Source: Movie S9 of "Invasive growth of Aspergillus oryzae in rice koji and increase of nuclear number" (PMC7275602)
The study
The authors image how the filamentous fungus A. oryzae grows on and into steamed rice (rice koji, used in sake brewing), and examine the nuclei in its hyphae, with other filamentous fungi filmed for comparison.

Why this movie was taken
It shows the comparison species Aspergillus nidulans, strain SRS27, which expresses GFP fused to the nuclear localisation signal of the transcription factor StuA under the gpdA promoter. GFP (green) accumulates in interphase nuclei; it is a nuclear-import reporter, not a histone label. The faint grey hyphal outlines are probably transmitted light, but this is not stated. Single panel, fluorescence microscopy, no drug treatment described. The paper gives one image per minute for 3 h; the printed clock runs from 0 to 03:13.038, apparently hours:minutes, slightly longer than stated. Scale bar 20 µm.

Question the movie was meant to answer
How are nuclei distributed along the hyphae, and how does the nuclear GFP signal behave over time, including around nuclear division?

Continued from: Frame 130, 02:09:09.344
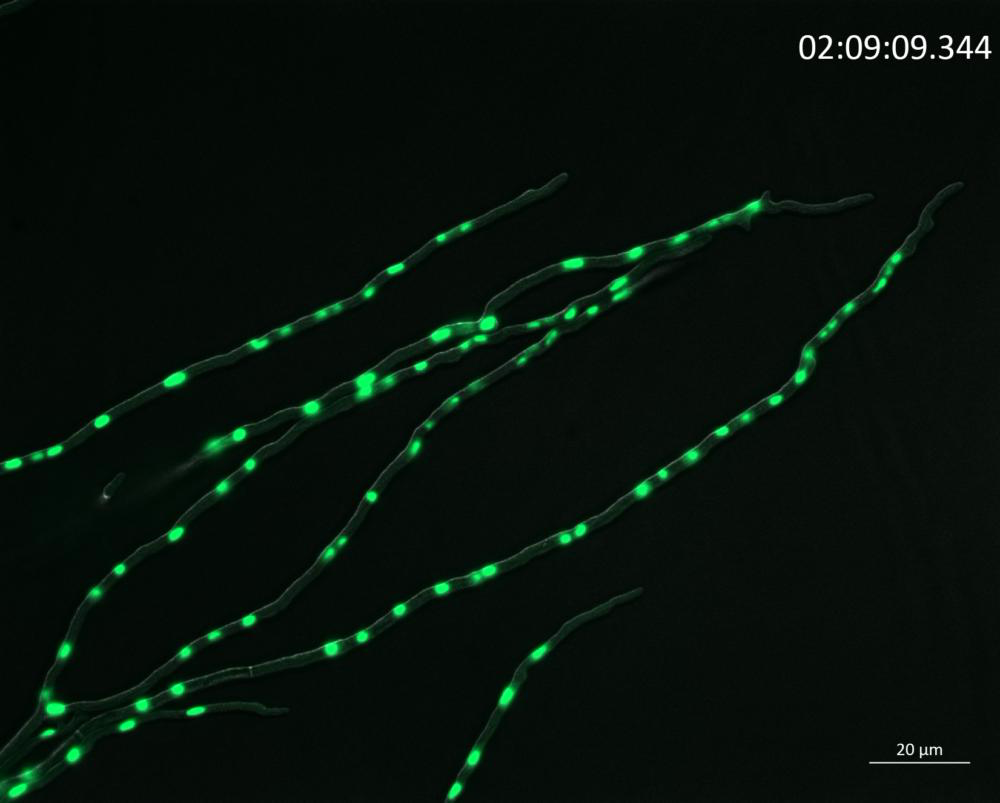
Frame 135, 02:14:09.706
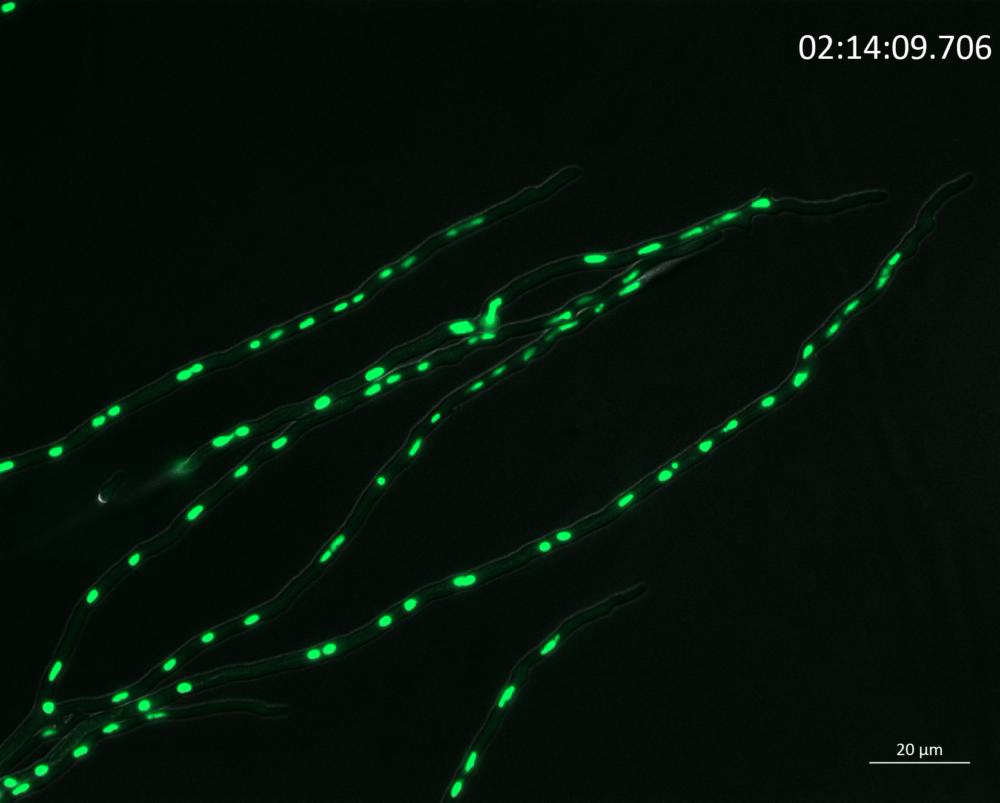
Nuclear transport is reversing in whole stretches of hypha, still within interphase. In the longest hypha, about eight nuclei ahead of the septum slid back 3.5–7 µm while the apex gained about 2.3 µm. In the left sister branch, by contrast, the forward nuclei advanced about 4–7 µm as the rearmost retreated about 4 µm. Retreat of a whole run could include local backflow, so motors need not explain everything; the opposed movement within the sister branch still favours them.

In the basal hypha, the foremost nucleus fell back about 10 µm, mostly in the last two minutes, to near its neighbour, and is now drawn out thin, probably under motor pull. It leaves an apex of more than 25 µm without nuclei behind a still stalled tip.

In the leftmost hypha, one large nuclear spot resolved into two without GFP loss, so overlapping nuclei probably parted rather than divided. At the septum, nuclei approached from both sides, narrowing the gap to about 27 µm, still without crossing. The uppermost tip gained about 2.4 µm; its leading nucleus remains at the lobes.

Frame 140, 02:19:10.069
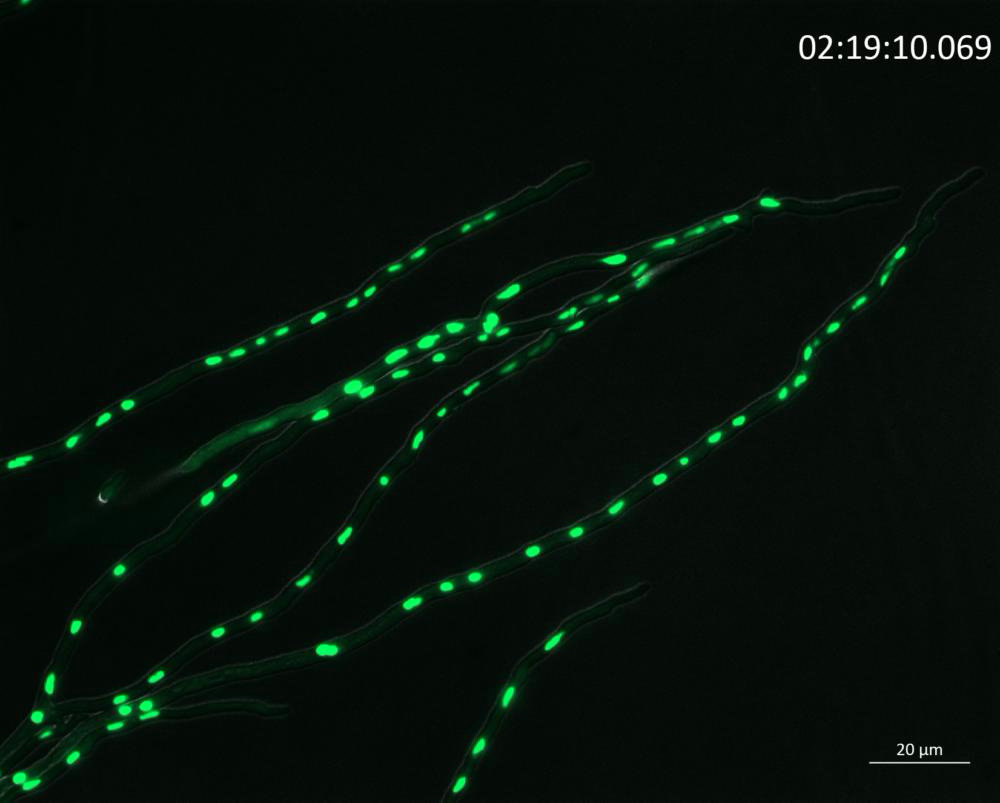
Mitosis has begun in the uppermost hypha, the first GFP release seen since the 43-min one. Its rearmost nucleus lost its reporter between about 137 and 138 min, and the pair ahead followed a minute later, leaving one faint trace in a stretch of brightened cytoplasm roughly 30 µm long. The hyphal outline sharpened as the GFP spread, which makes defocus unlikely and fits opening of the nuclear pores. The front is moving tipward at roughly 12–20 µm/min, several times slower than the 60–70 µm/min in the longest hypha. Nuclei farther forward still hold GFP, and the tip gained about 3 µm, so growth continues ahead of the wave.

The neighbouring hyphae remain in interphase, including the longest one at about 87 min since recovery, which again supports independent cycles. There, nuclei behind the septum retreated about 8 µm, widening the gap to roughly 36 µm. In the left sister branch, two nuclei converged to about 6 µm apart while those behind retreated, opening a gap of about 23 µm.

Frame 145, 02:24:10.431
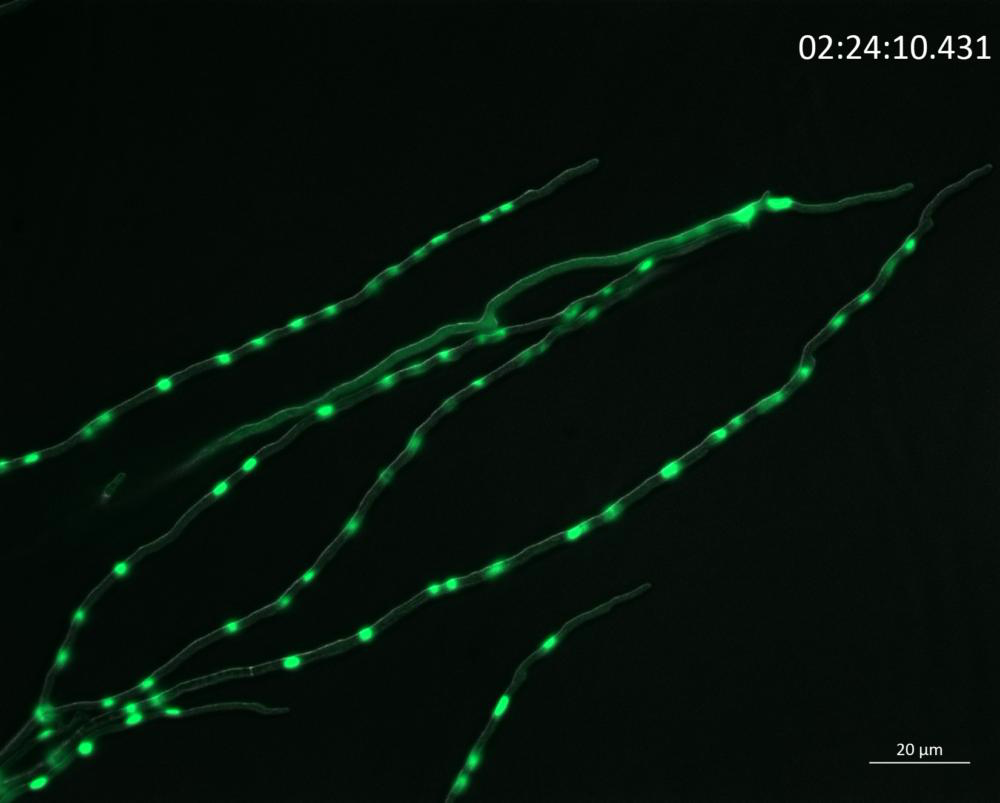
The mitotic wave in the uppermost hypha has now swept almost to its front. GFP release advanced nucleus by nucleus, through the cluster at the old swelling by about 142–143 min and to the lobed region by 144 min. It covered some 90 µm in five minutes and seemed faster in the forward half. Only the foremost two or so nuclei clearly retain GFP, while the cytoplasm brightens behind them. This orderly spread fits a CDK1-driven trigger relayed through shared cytoplasm. The rear, open for about 7 min, shows no daughter nuclei yet. The tip still gained about 2.5 µm, so growth continues while most of its nuclei are in mitosis.

Other hyphae remain in interphase; their nuclei now look hazy from defocus but keep their GFP. In the longest, the touching pair ahead of the septum parted to about 16 µm, mostly after 142 min and without GFP loss. The rear member approached the septum without crossing it. The basal hypha's foremost nucleus has edged about 5 µm tipward again, behind a tip that remains stalled.

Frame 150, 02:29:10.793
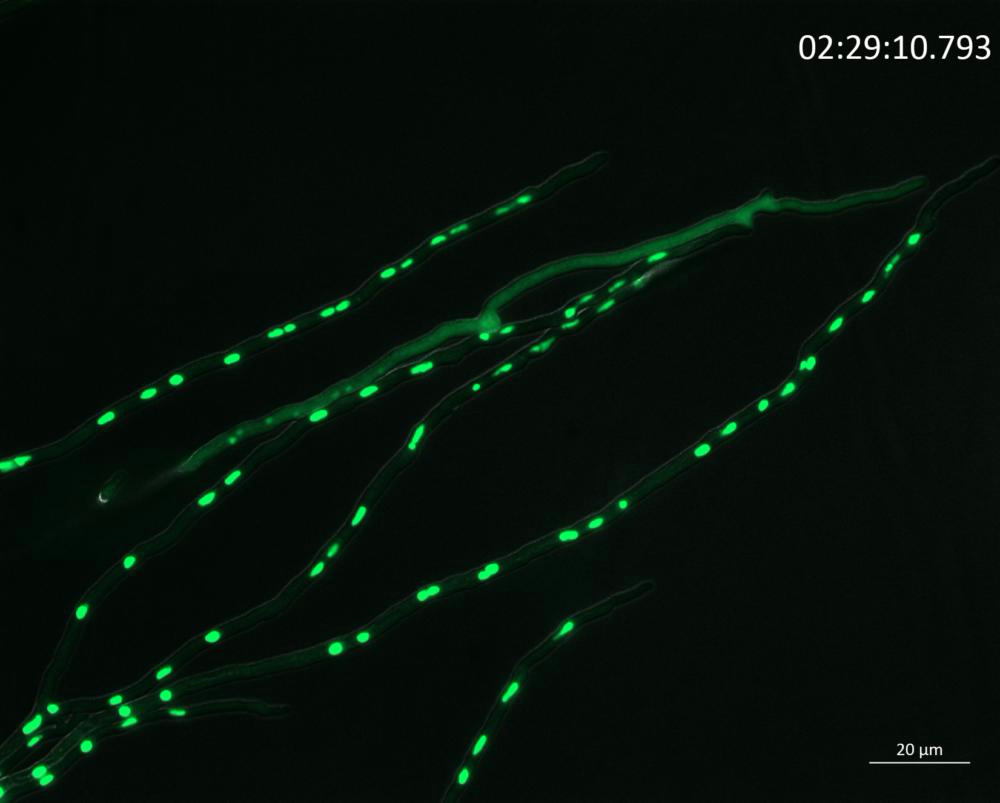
The uppermost hypha is starting to leave mitosis at its rear, just after its front entered. Its foremost nuclei held their GFP until about 145 min and had lost it by 146, as the neighbours came into sharper focus, so this was true release. The reporter now fills the cytoplasm to the apex. The first faint nucleus appeared at the rear at about 147 min, and by 149 min about four or five small, dim spots trail along that stretch. Nuclei that opened first are therefore re-importing first, about 10 min after release, so exit follows the same tipward order as entry. Several spots where about three nuclei released GFP suggest daughters, though overlap limits counting. The tip still gained about 3 µm.

The other hyphae remain in interphase, with crisp, GFP-filled nuclei. In the longest, the nucleus approaching the septum turned back about 9 µm tipward, widening the gap to roughly 35 µm. In the left sister branch, a rear nucleus apparently retreated about 10 µm to the base.

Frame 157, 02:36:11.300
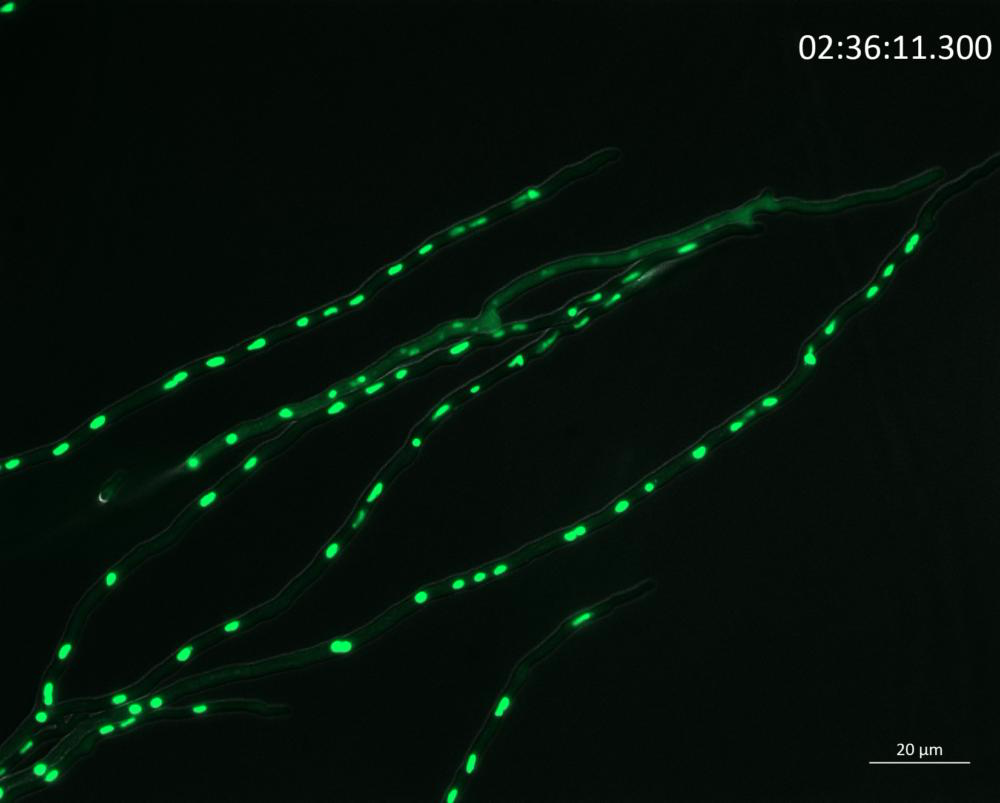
The uppermost hypha is rebuilding interphase nuclei in a second tipward wave, as exit follows the path of entry. Rear daughters have brightened into compact nuclei, smaller and dimmer ones extend to the old swelling, and faint spots now reach almost to the lobes. Re-import crept forward along the rear half, then appeared along roughly 45 µm beyond the swelling within a minute or so. Nuclei there released GFP at about 142–144 min, so recovery takes roughly 12–14 min, slightly longer than at the rear and about twice as long as the 5–7 min seen earlier in the other hyphae. Cytoplasmic GFP dims as import resumes but persists at the apex. The brightness gradient probably reflects time since pore reassembly; crowding and backward drift still prevent a firm daughter count. The tip gained about 3 µm, so growth continues through mitotic exit.

Neighbours remain in interphase, the longest hypha about 104 min after recovery. There, two touching pairs resolved into four nuclei without GFP loss, hence separation rather than division. The gap at its septum stays uncrossed at about 37 µm. The basal hypha's foremost nucleus moved about 4–5 µm tipward; its tip remains stalled.

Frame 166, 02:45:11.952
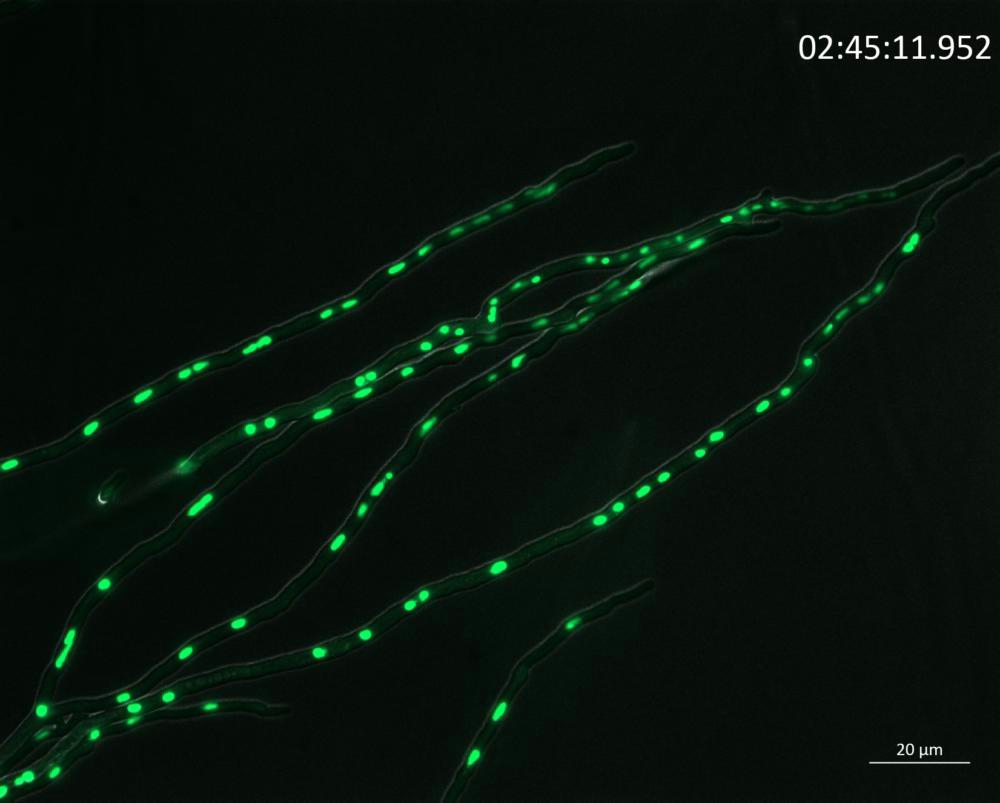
The uppermost hypha has finished rebuilding interphase nuclei along nearly its whole length. Compact, GFP-filled nuclei now reach the lobes, and its cytoplasm has dimmed as the reporter returned to them. About three small, faint nuclei lie inside the slender apex, which no nucleus had visibly entered before. They appeared there by about 160 min, roughly 14 min after the front nuclei released GFP, so they probably moved in while open and invisible. The foremost trails the tip by about 16 µm, while the tip gained about 5 µm. About 25 nuclei are countable, several in pairs, against roughly 11–15 before release, which fits one division; individual pairs could still be sisters or neighbours.

The other hyphae stay in interphase and keep shuffling nuclei. In the left sister branch, a nucleus retreated about 11 µm until it touched the one behind, opening a roughly 30 µm gap. In the longest, about 113 min after recovery, a touching pair parted to 10 µm without GFP loss. Rounded dark bodies, probably vacuoles, now show behind its septum, still uncrossed. The basal hypha's tip remains stalled.

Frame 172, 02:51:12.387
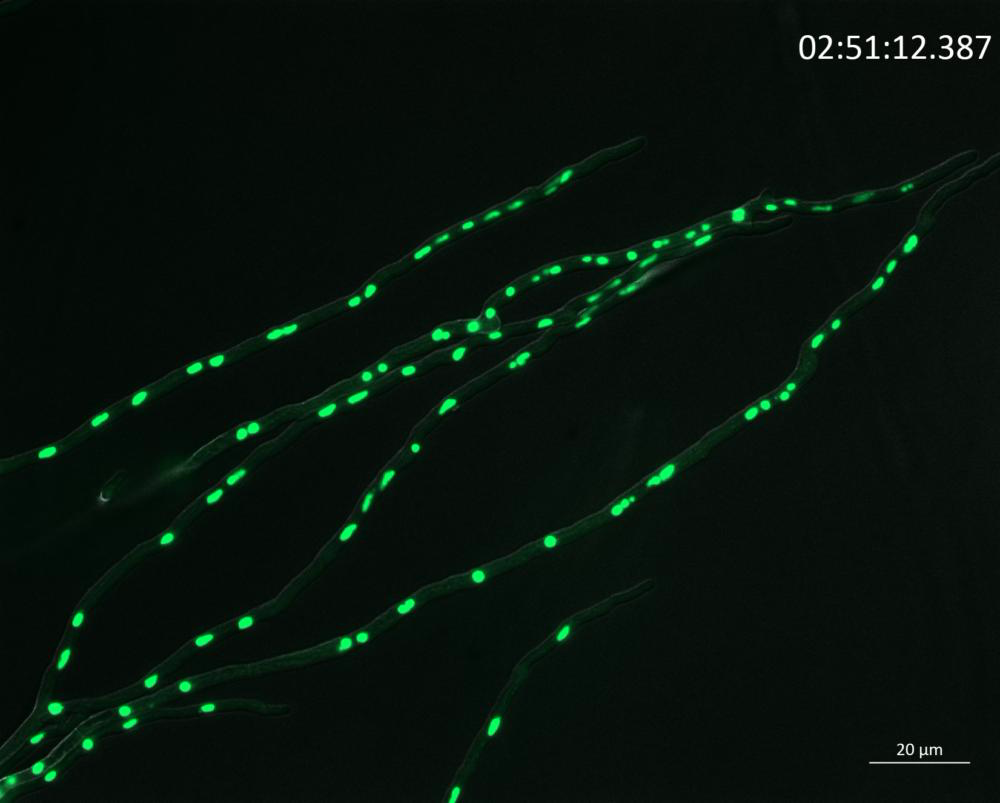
The uppermost hypha has completed its return to interphase. Nuclei inside its slender apex, faint before, are now clearly GFP-filled, so import has recovered up to the front. Its tip gained about 3 µm and the foremost nucleus kept pace, trailing by about 15 µm.

Other hyphae remain in interphase, and their nuclei keep being moved individually. In the left sister branch, one nucleus ran about 15 µm tipward, mostly in the last two minutes. This closed the gap ahead but left about 24 µm behind it, while a touching pair farther forward parted. In the longest hypha, about 119 min after recovery, a single large spot resolved into two nuclei now 16 µm apart. GFP never dispersed and the hypha's count stays near 20, so overlapping nuclei probably separated rather than divided. Its septum remains uncrossed.

The leftmost hypha's leading nucleus advanced about 5 µm, while nuclei in the isolated hypha below the longest one retreated 2–8 µm behind an unmoving tip. The basal hypha's tip is still stalled.

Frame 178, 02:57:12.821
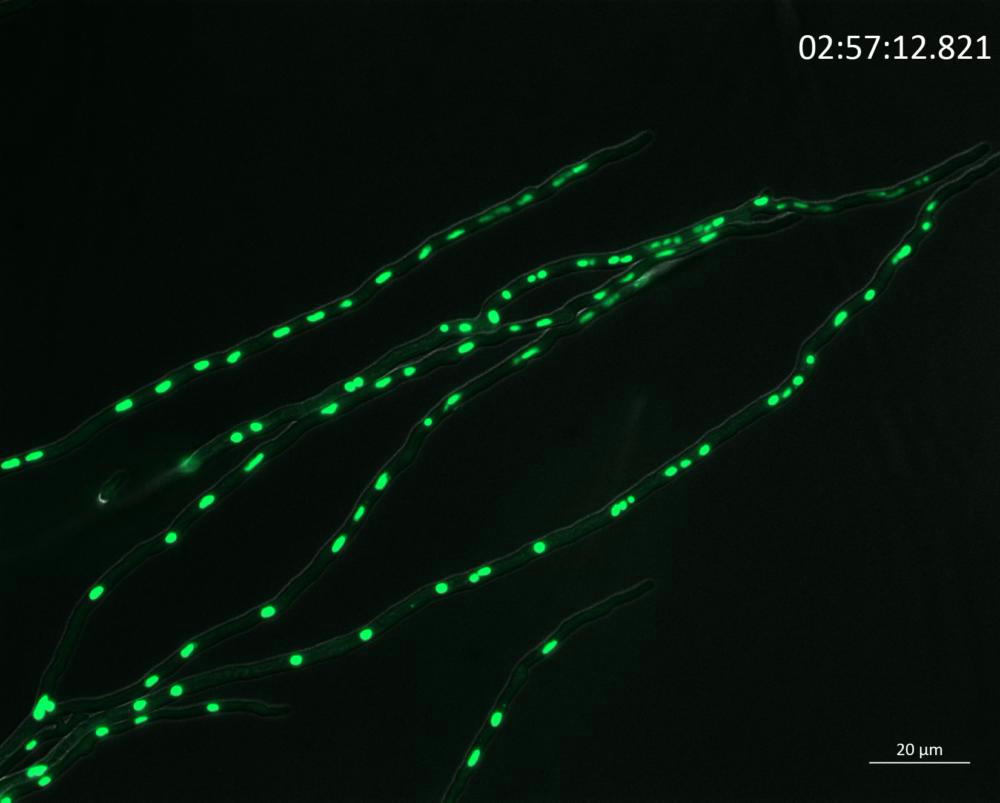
Nuclei are being re-spaced within interphase rather than divided. The haze near 173 min struck every hypha at once and the same nuclei returned bright, so it was defocus, not mitotic release. The longest hypha is now about 125 min past recovery.

The leftmost hypha shows spacing best: its touching and close pairs parted to roughly 7–9 µm, leaving a fairly even row except for a gap of about 20 µm at the rear. Motors pulling nuclei apart, perhaps with mutual exclusion, could produce this. The same process also unevens spacing: at the base of the left sister branch one nucleus ran about 10 µm backward, mostly in one minute, joining a cluster while its neighbour advanced about 6 µm.

In the longest hypha, front nuclei moved about 4–9 µm tipward while one nucleus retreated about 10 µm toward the septum. It stopped roughly 9 µm short, narrowing the gap to about 24 µm, still uncrossed.

The uppermost tip gained about 2 µm and its leading nucleus about 4 µm, now trailing by roughly 14 µm. The basal hypha's tip remains stalled.

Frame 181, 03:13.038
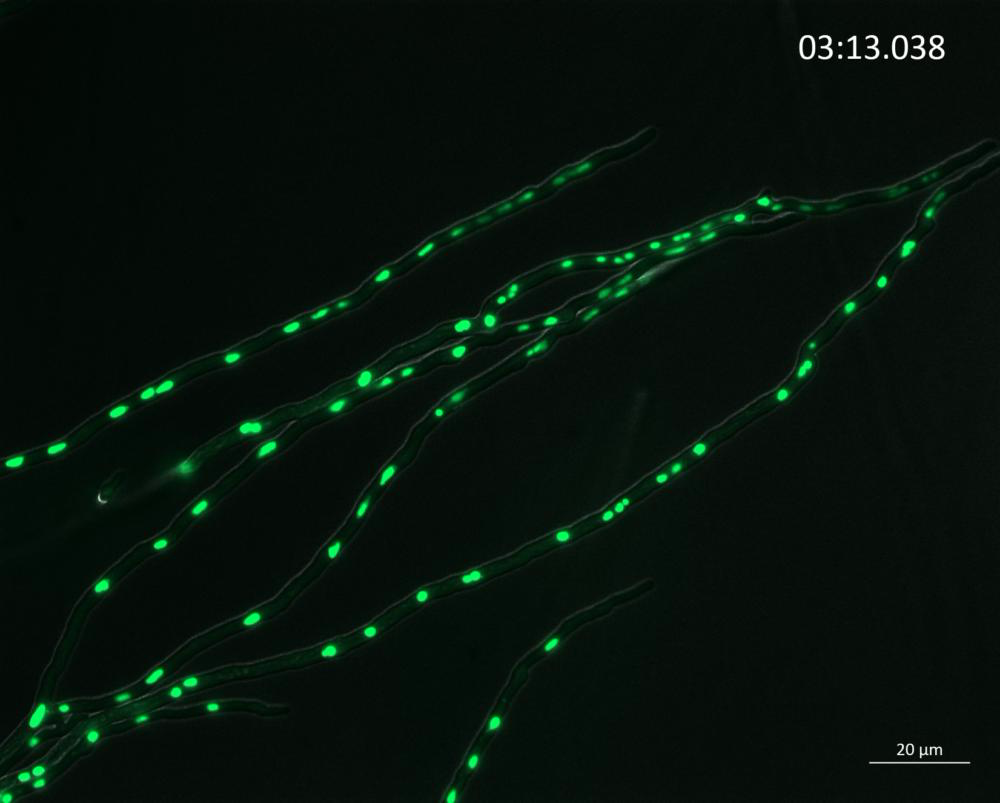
Nuclei are still being moved one by one within interphase in these last three minutes (the final clock follows 02:59:12 by one step, so it means 3:00:13, matching the stated 3 h). The longest hypha ends about 128 min after recovery without a second division, and the leftmost one about 157 min after its own.

The even row in the leftmost hypha proved temporary: one nucleus ran about 8 µm backward, mostly in the last minute, almost joining its neighbour and leaving a gap of nearly 15 µm. At its rear, a close pair parted to about 9 µm. Spacing therefore looks dynamic, with no fixed interval. In the right sister branch, rear nuclei retreated about 7–8 µm while front ones advanced 2–3 µm, again favouring motors over bulk flow alone.

At the longest hypha's septum, the approaching nucleus withdrew about 7 µm. Behind it, a nucleus ran about 8 µm tipward, touched the next, then parted. The gap, now about 28 µm, was never seen crossed.

Front nuclei of several hyphae dimmed together, probably defocus. The uppermost tip gained nearly 2 µm; the basal hypha's tip remains stalled.

